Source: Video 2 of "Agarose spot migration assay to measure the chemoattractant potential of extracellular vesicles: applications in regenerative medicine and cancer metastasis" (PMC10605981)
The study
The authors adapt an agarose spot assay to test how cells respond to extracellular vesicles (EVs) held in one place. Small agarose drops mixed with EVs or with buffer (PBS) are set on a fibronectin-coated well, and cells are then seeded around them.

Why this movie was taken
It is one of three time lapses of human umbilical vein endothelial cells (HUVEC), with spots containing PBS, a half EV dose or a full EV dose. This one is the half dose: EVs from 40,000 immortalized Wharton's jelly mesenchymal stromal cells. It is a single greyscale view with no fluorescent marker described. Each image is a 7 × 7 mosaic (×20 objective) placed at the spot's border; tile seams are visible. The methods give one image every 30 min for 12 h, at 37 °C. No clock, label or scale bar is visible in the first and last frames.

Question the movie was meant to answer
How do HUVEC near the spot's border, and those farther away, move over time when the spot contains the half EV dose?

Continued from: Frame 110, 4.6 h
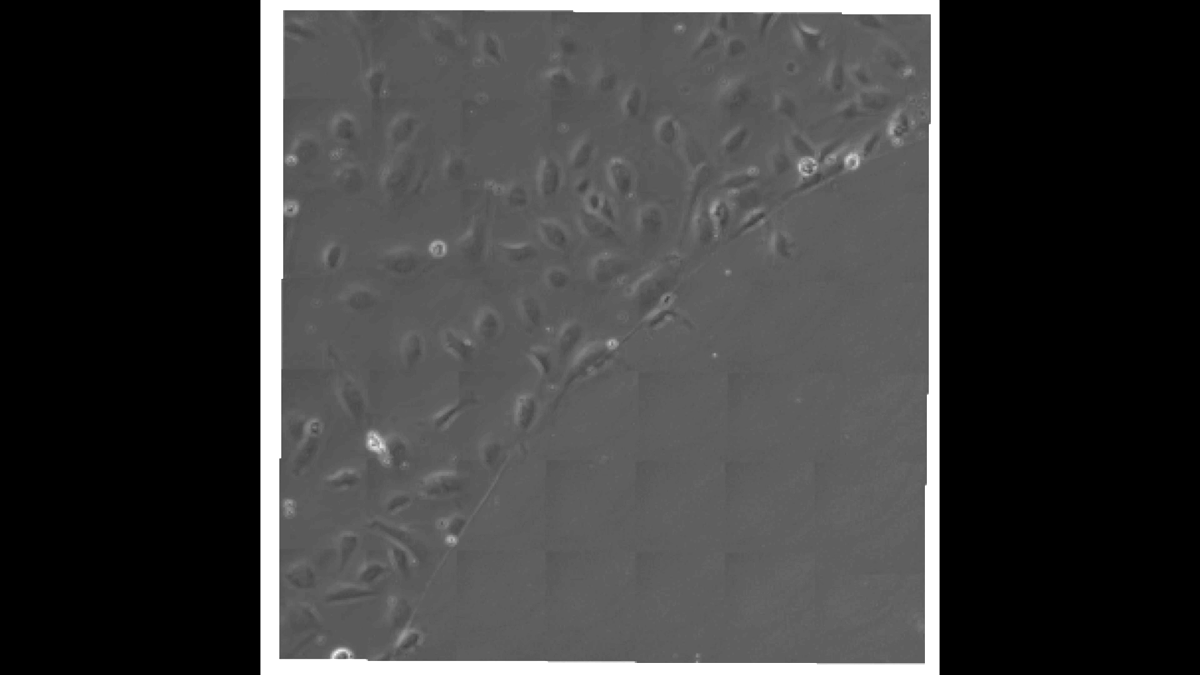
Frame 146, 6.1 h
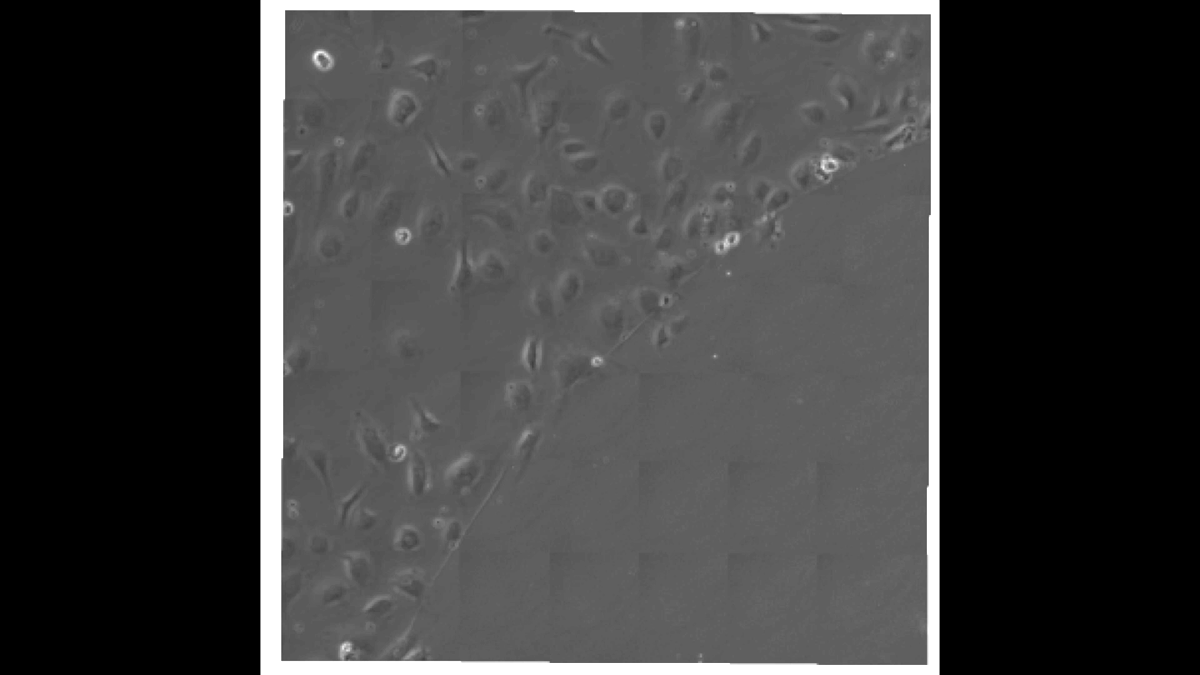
The endothelial cells are still dividing and probing under the gel, but they are not advancing far into it. The mid-border invader completes its entry: its body draws in behind the curved process and ends as two small, adjacent bodies just inside. These could be one lobed cell or two cells, since I see no clear mitotic rounding. At the lower end of the border, the compact, wedge-shaped cell now lies wholly past the edge, with another cell pressed on the rim behind it, but it slides toward the limit of the view instead of going deep. The first invader shifts back to the rim and becomes ragged, perhaps retracting or deteriorating, which weakens the idea of a strong inward pull.

Beside the mid-border invader, a broad rim cell rounds up fully, then is replaced by two flattened cells within about an hour, clear mitosis outside the edge. Rounded cells farther away also give way to flatter ones, so division adds to crowding both near and far. A new bright doublet on the upper rim may be dividing or dying. Near the lower border, a cell reaches the edge and elongates along it, consistent with contact guidance, while distant cells keep mixed orientations.

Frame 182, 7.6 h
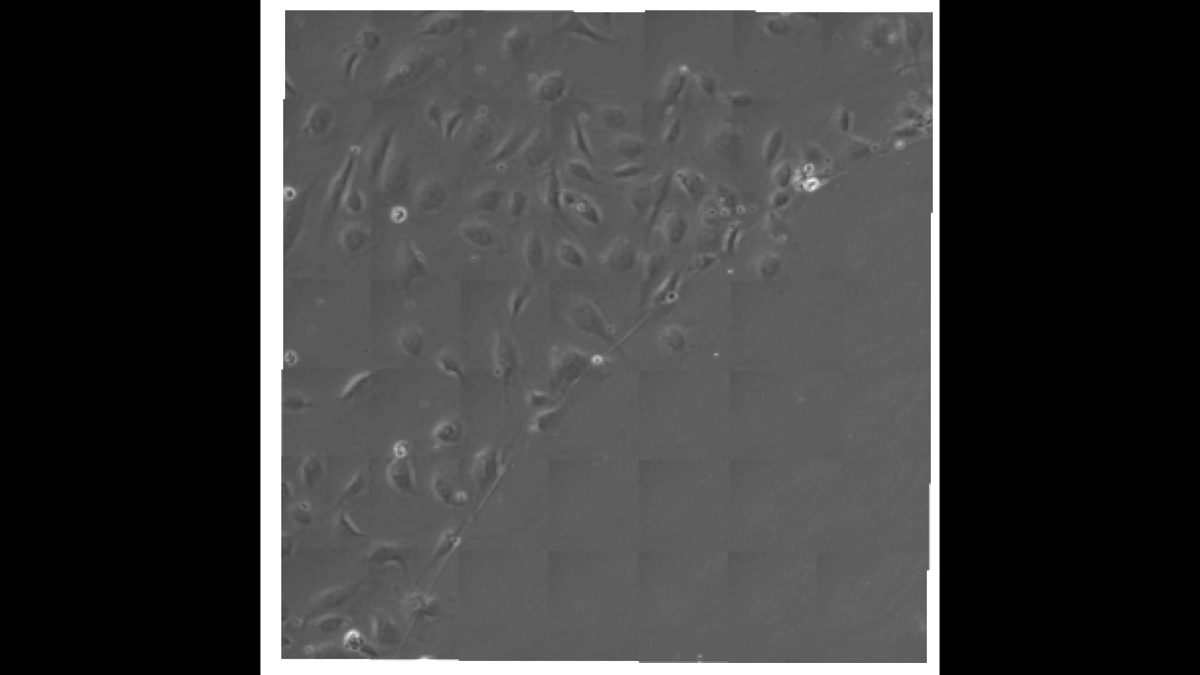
The endothelial cells under the gel are now moving inward, though only by about one or two cell lengths. The ragged cell at the upper rim was probably not deteriorating, as I suggested earlier. It throws several finger-like processes onto the spot side, and by the end a flat, round cell lies inside with a second body nearer the rim, either a follower or a partner hidden in that ragged mass. At mid-border, the two small bodies join into one flattened cell that lies slightly deeper, so they were probably one lobed cell pulling on the fibronectin floor. These advances favour attraction somewhat, but so few cells could also reflect exploration of open space.

The bright doublet on the upper rim gives way to slender cells along the border, favouring division over death. Far away, a bright round cell is replaced by two flat ones, also probably mitosis. The nearby bright cluster on the rim persists with small blebs, perhaps dying. Most other cells reorient without a common heading.

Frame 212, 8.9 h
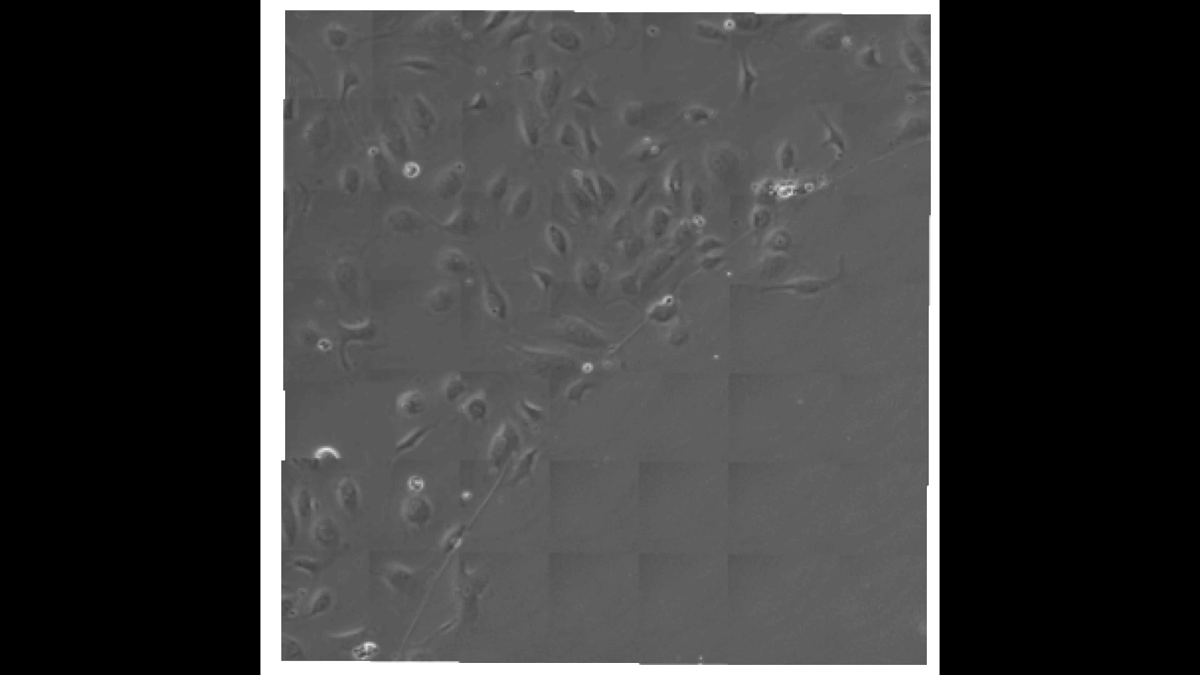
The endothelial cells are now entering the spot at several separate places, which weakens the idea that one loose stretch of gel edge let them in. At the lower rim, a ragged cell, different from the one that crossed earlier at the border's lower end, extends across the border, draws its body through within about half an hour, then spreads into a broad, thin sheet inside, as if gripping fibronectin beneath the agarose. Farther up, cells that had lain against the edge become spindles across it, and two end just inside.

The leading cell near the upper rim goes deepest, advancing as a spindle and then stretching out long, roughly parallel to the border, with two rounder bodies behind it. The mid-border invader hardly moves, so the inward drive is uneven. Some crowded cells behind the rim lengthen toward it, but distant cells still point every way. This favours a short-range EV cue, though crowding and open space could also contribute; only the PBS spot can separate these. The blebbing cluster on the upper rim spreads into fragments, making death more likely.

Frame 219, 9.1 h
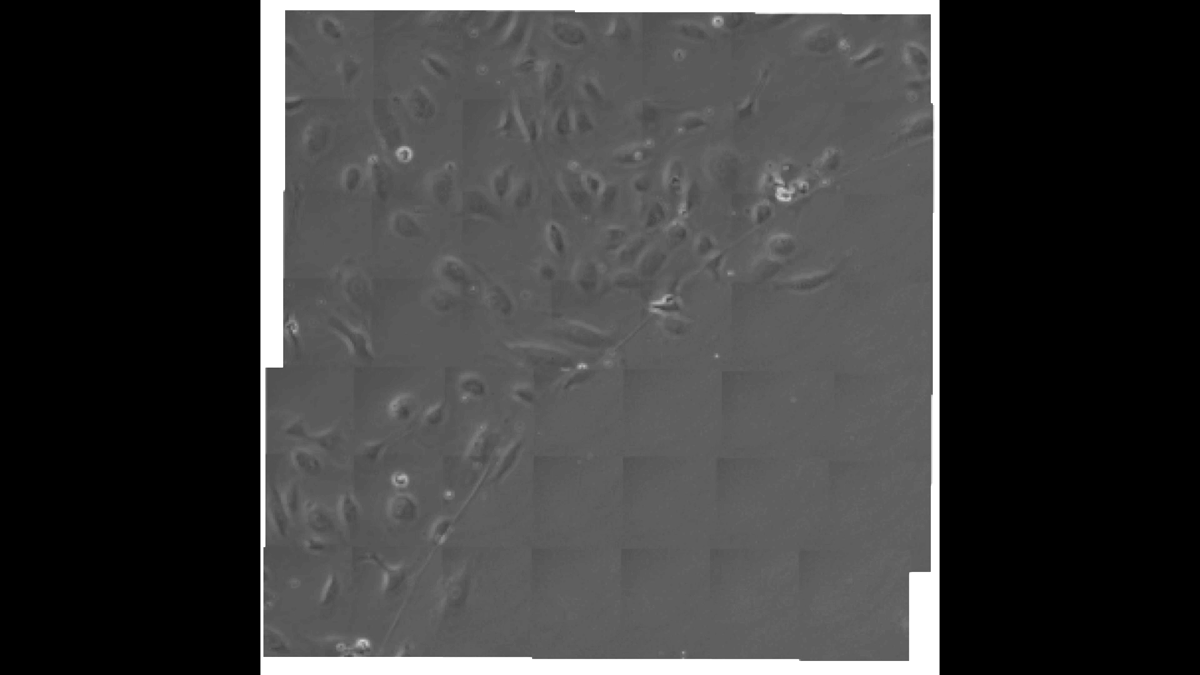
The endothelial cells already under the gel mostly hold their ground and contract, rather than pressing deeper. The lower tiles have been re-stitched sideways, so apparent movement there is not migration. Allowing for that, the lower invader stays in place but draws in its ragged processes and becomes a compact oval, probably turning over adhesions after its rapid entry. The leading cell also pulls in its long ends into a thicker spindle, while the two bodies behind it and the mid-border invader barely advance.

Probing continues at the rim: one crowded cell becomes triangular and pushes a point across the border. Farther out, a bipolar cell moves rimward trailing a long tail, yet a cell near the lower rim carries a branched process pointing away, so headings remain mixed. Far from the gel, two small joined cells lie where a bright round cell sat, probably daughters still linked after mitosis, although that cell was cut by a seam. Overall, inward movement looks intermittent, which fits weak attraction or exploration.

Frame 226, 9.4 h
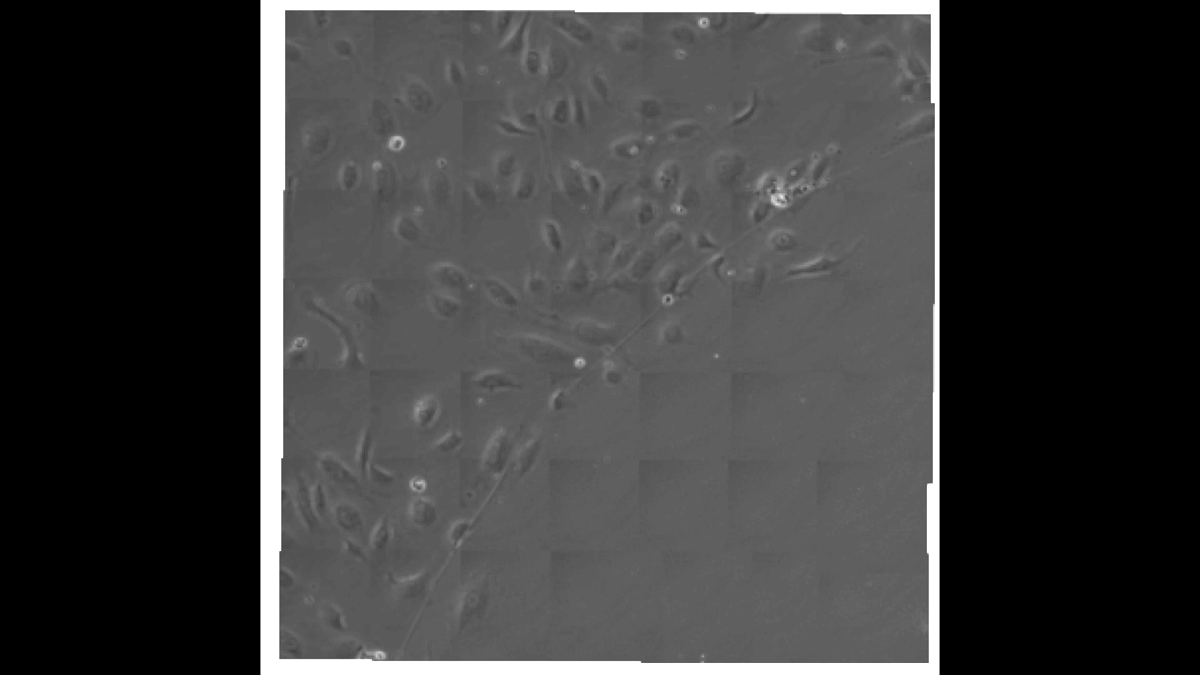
The endothelial cells resume probing and short steps under the gel, after the contraction seen before, and this supports intermittent crawling rather than a steady pull. The lower tiles are again re-stitched sideways, so I judge motion there against the border. The leading cell re-extends a thin process deeper into the spot and now looks split lengthwise, either forked or two cells side by side. The flat body behind it separates from its round partner. Near mid-border, a spindle lying just inside appears to round up slightly deeper, while another cell reaches the rim behind it.

Other rim cells do not commit. The triangular cell narrows into a curved spindle still straddling the edge, and where a bright, ragged cell sat, a flattened cell now lies just outside, probably having withdrawn. The lower invader barely moves. A cell outside the lower rim has pulled in the branch that pointed away. Distant cells reshape with mixed headings, and a thin strand joining two of them is gone, so long-range attraction remains unsupported.

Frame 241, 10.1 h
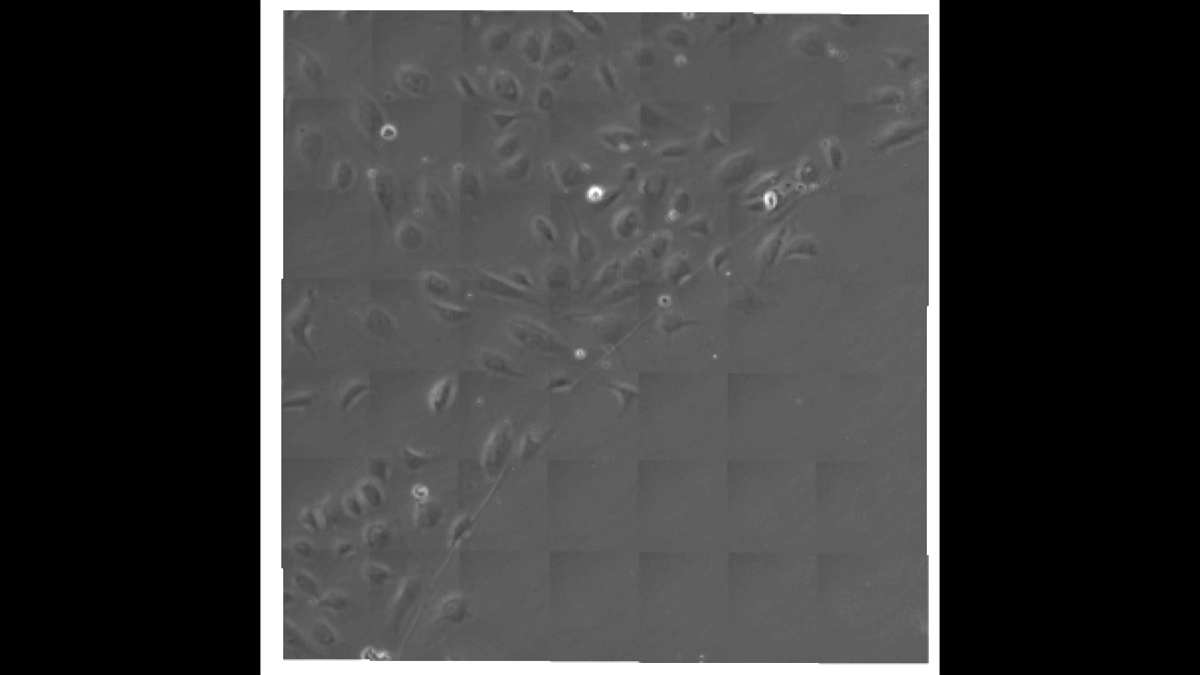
The endothelial cells under the gel keep testing directions instead of following one, and no new cell clearly enters. The leading cell spreads into a forked fan with a concave outer edge, then loses its deep process and contracts into a compact wedge, slightly back toward the rim. It now looks like one body, so the lengthwise split was probably a fork rather than two cells. Its round neighbour elongates and ends beside it, perhaps in contact.

Mid-border, a small round invader stretches into a crescent, then a forked shape slightly deeper, and the cell above it extends a pointed process inward. In contrast, the curved cell straddling the rim fans out and then shortens to an oval there, while the lower invader becomes compact and moves no deeper. Such turnover suggests a weak or shallow cue.

In the crowd outside, a newly bright, round cell is probably entering mitosis. The long distant cell shortens and shifts away from the spot, again arguing against long-range attraction.

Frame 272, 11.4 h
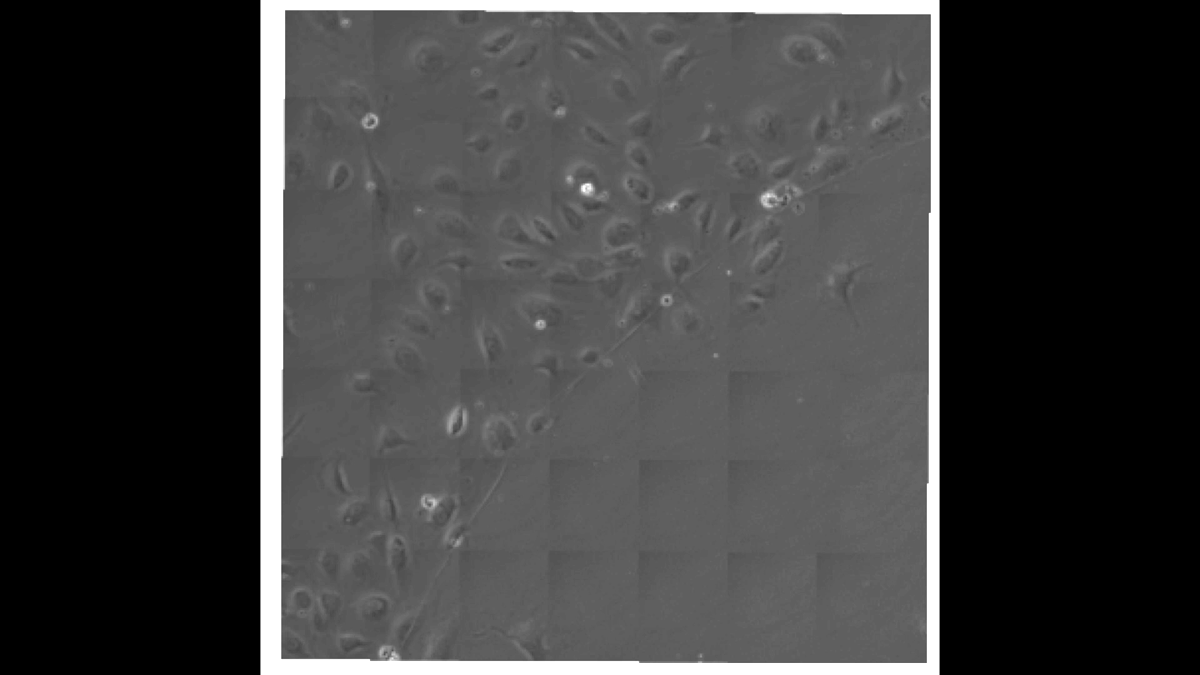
The endothelial cells under the gel can both advance and apparently divide, so its underside supports migration and proliferation. The leading cell narrows around a tail toward the rim, then pulls away and spreads into a many-pronged star one to two cell lengths deeper, its clearest inward advance yet. Behind it, a faint, flat cell rounds up brightly and is replaced by two small adjacent bodies, probably daughters. Cell number inside can therefore rise without new entry, although one more cell also slips past the upper rim and flattens just inside.

Near the lower border, a second cell comes into view under the gel from beyond the field, several cell lengths inside. A thin, arched strand briefly links it to the lower invader, perhaps a process or a tether. The newcomer stays deep, trailing a long process toward the border, while the lower invader moves back closer to the edge. At mid-border the forked cell contracts back to the rim, a neighbour pokes a thin process inside that leaves only a faint remnant, and another invader rounds in place. Such mixed behaviour fits a weak cue or persistent random crawling.

The bright round cell in the crowd stays bright and becomes ragged without clear daughters, so my mitosis reading now looks wrong; death is likelier. Distant cells keep mixed headings.

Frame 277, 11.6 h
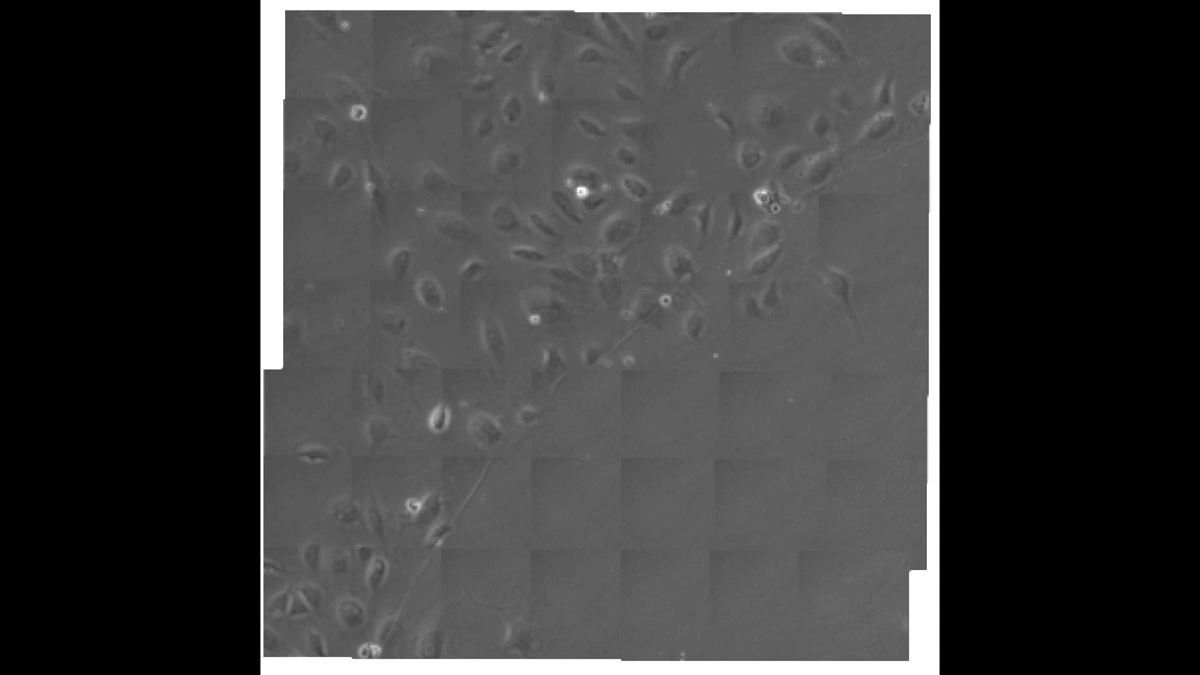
The endothelial cells already under the gel keep reshaping and spreading, but no new cell clearly enters. The leading cell draws in most of its prongs and becomes a narrow body with a long process pointing deeper and a thin one behind. Its body hardly advances, so it has probably concentrated protrusion along one axis after branching exploration. Behind it, the two small bodies have separated and flattened, one into a pointed triangle, which strengthens the case for division inside the spot.

The mid-border invader narrows from round to oval in place. Allowing for another sideways re-stitch of the lower tiles, the deep cell near the lower border contracts around its body while a faint, curved strand still runs from it, and the lower invader stays close to the edge. The two are now separate, with no strand seen joining them, so their contact was brief.

The upper-rim cluster breaks into more fragments, supporting death. Far from the spot, a crescent-shaped cell has apparently swung into a spindle on a new axis, and a rounded cell flattens against its neighbours. Their mixed orientations still argue against a long-range EV cue.

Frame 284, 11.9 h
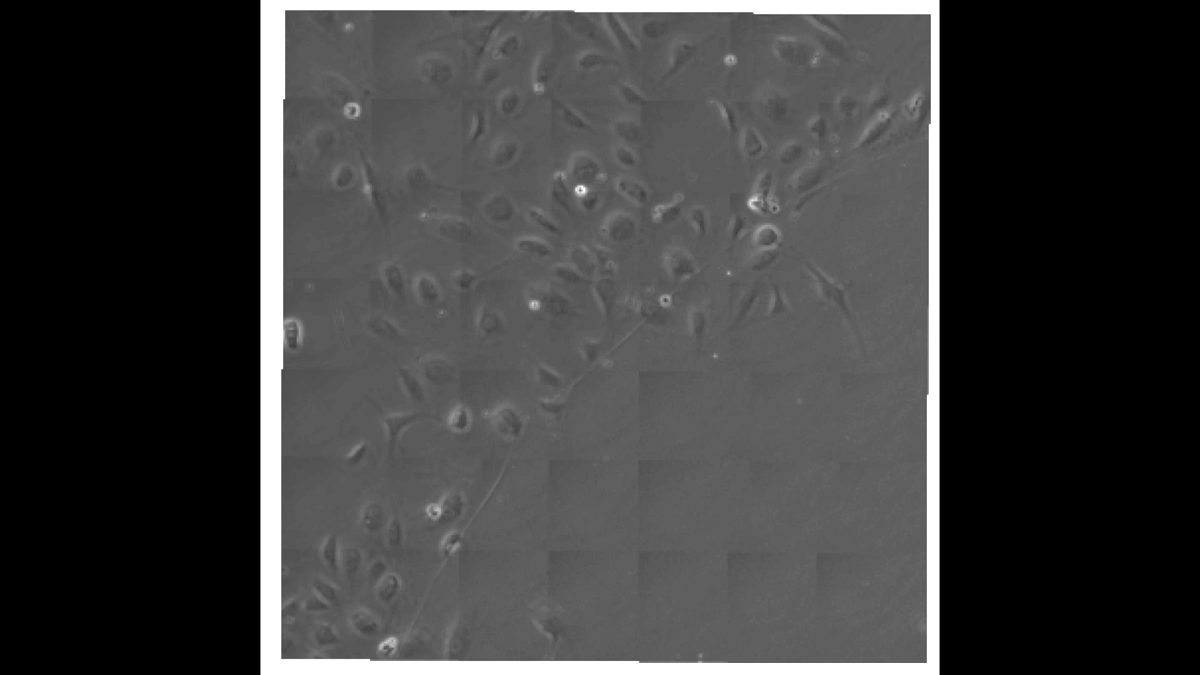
The endothelial cells already under the gel extend and probe further, but few bodies advance. The leading cell stretches into a long spindle with processes both deeper and back toward the rim. Opposing pulls on its two ends probably explain why its body stays almost still. Of its two small neighbours, one lengthens and the other stays pointed, as expected of daughters respreading. Just inside the upper rim, the flat cell that entered last rounds up brightly, probably starting another division within the spot, although detachment is possible. Near the lower border, after correcting for re-stitched tiles, the deep cell draws in its curved strand and spreads a short, broad front, while the lower invader stays nearer the edge.

At mid-border, a compact rim cell flattens into a crescent on the edge, while the lower-rim spindle shortens without entering. Far away, one cell becomes three-armed and a small spindle turns and shifts rimward, but neighbours keep mixed headings. After nearly 12 h, invasion remains shallow and local. That is compatible with a short-range EV cue, but without the PBS spot it cannot be separated from exploration.

